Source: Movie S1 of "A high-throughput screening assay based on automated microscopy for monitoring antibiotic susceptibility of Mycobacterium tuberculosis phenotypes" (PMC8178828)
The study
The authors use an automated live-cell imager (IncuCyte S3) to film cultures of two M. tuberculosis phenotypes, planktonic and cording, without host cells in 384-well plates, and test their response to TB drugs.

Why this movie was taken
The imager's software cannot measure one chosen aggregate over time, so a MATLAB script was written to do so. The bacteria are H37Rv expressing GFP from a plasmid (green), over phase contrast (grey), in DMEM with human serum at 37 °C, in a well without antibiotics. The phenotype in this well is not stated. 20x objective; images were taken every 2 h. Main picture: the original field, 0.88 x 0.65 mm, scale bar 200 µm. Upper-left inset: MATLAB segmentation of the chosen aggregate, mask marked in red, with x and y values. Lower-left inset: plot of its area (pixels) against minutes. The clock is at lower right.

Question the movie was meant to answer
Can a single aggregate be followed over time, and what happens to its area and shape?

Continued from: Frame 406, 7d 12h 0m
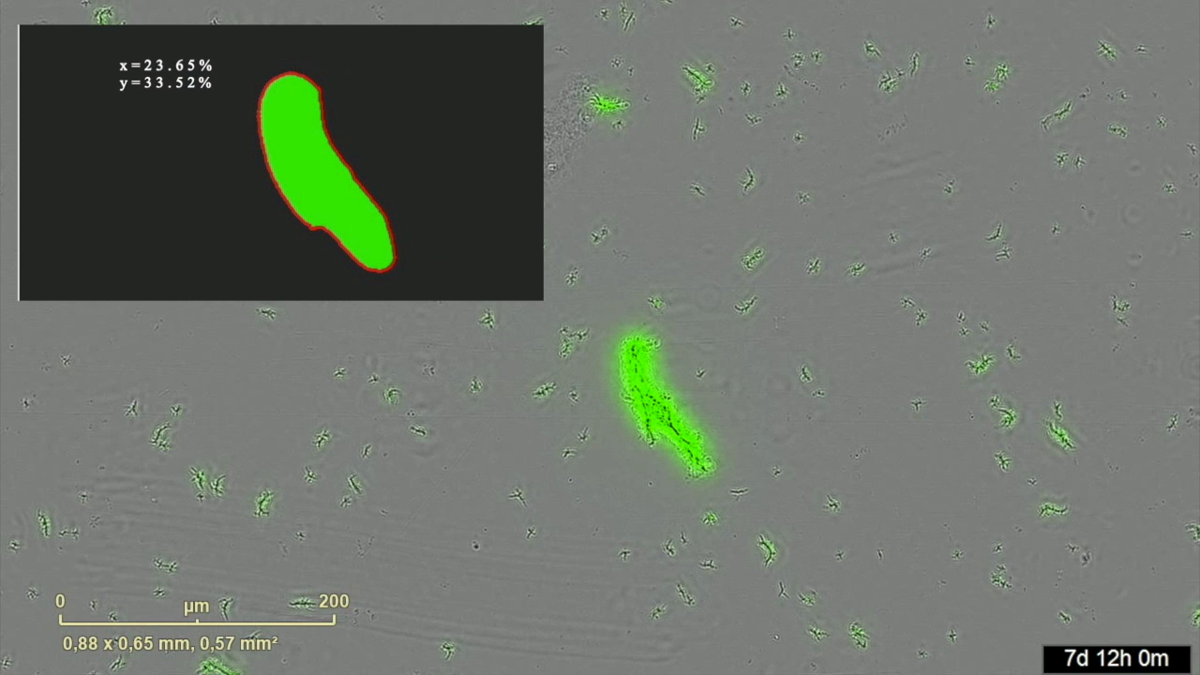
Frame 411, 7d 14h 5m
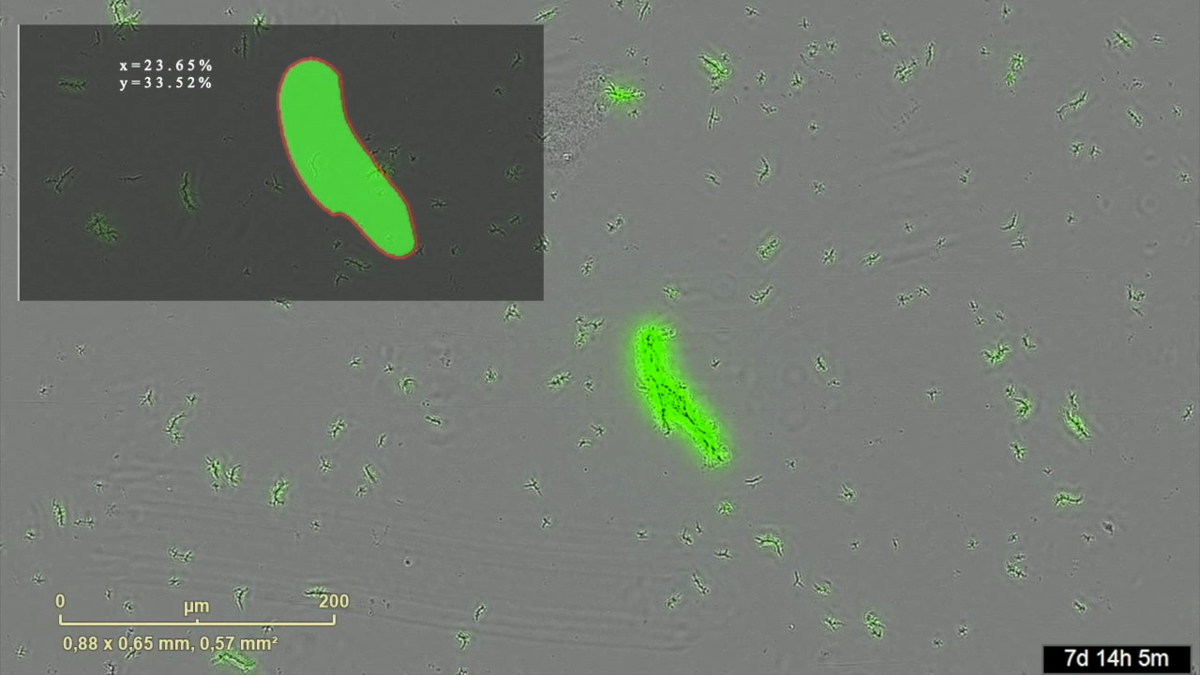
The cord remains a bound, settled bundle with no measurable growth, as expected over two hours of a roughly one-day doubling. Its bend and branching dark strands persist, and the mask keeps its length and width within flicker.

The bacterial event is passive: the multi-rod cluster below the cord, which had paused, moves again. It shifts roughly 10–12 µm relative to its neighbours and changes from a slanted to an arched outline, probably by turning or tipping. It has therefore not re-anchored firmly, and medium flow or plate handling probably nudged it, since polar growth is too slow. Its rods stay together.

The cord, most neighbours and the granular patch share a shift of about 14 µm, favouring repositioning; the mask follows afterwards. As the inset fades, narrow bundles and a broader branched cluster with GFP emerge beneath it. They are unveiled rather than newly grown, and show that multi-rod clustering extends across this part of the field too.

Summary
*M. tuberculosis* rods elongate at their poles and divide, but their waxy envelopes keep sisters stuck together, so growth builds bundles rather than dispersed cells. At 1d 21h the field held scattered single rods or tiny clumps and one aggregate whose dark, rod-filled core was about 36 µm long inside a wider GFP glow. It turned, drifted some 65 µm and became slimmer with little change in area, then stopped travelling by about 2d 18h. From then on it lengthened and thickened together: about 80 by 18 µm at 5d 0h and 115 by 28 µm at 7d 12h, bent throughout, its core branching into strands and then filling with fine texture, probably as bundles buckled while still bound. Its mask area doubled about every 30 h until day 5, then ever more slowly, but it did not stop growing or visibly break up. Over the same days, many small neighbours became curved or star-like multi-rod clusters. Several were carried tens of micrometres between images, mostly keeping their form, and one group near the cord divided.

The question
Yes, one aggregate can be followed. The mask keeps to the dark core of the same cord from 1d 21h to 7d 12h, and moves exactly as the cord does once its short display delay is allowed for. Measured at the inset's constant magnification, the projected area rises about sevenfold, from roughly 400-460 to 3,200 µm². The shape changes from a short, slim core to a long, bent cord, with a length about 4 to 4.5 times its width for most of the film. The printed areas, 3,152 to 11,394 pixels, climb in equal steps of 121.21 and do not match the image on show: the plot starts more than a day ahead of the clock. They understate the growth. With one well and no drug, the movie cannot show how treatment changes this.

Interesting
1. The area doubling time rose from about 30 h to about 60 h around day 6-7, and to roughly 90 h in the last half day. H37Rv microcolonies on solid medium have a median near 23 h (PMC7263823). If depth grew with width, volume would have risen some 15- to 25-fold, close to one doubling every 30 h, so slowing may be partly hidden in depth; crowding or nutrient limits are alternatives. The slowing is fairly certain, its cause is not. Confocal volumes and a growth reporter or fluorescent D-amino acid pulse would separate these.

2. The largest aggregate made a cord while many small neighbours made splayed clusters in the same medium. It began far larger, so size, rod alignment or envelope lipids could decide this; I am confident of the difference, not the cause. Deleting *pcaA*, which alters trehalose dimycolate, gives clumps of lower aspect ratio in other work (PMC10642369). Tracking founders of known size in both strains would test it.

3. Small clusters moved mostly intact, and contacts did not last: one overlapped the cord at 6d 10h and was gone two hours later. Cohesion may exceed attachment to the plastic or to other clusters, so clusters could disperse as multicellular units and the cord probably grew by division. I am moderately sure, since images are 2 h apart. Faster imaging under controlled flow would test it.

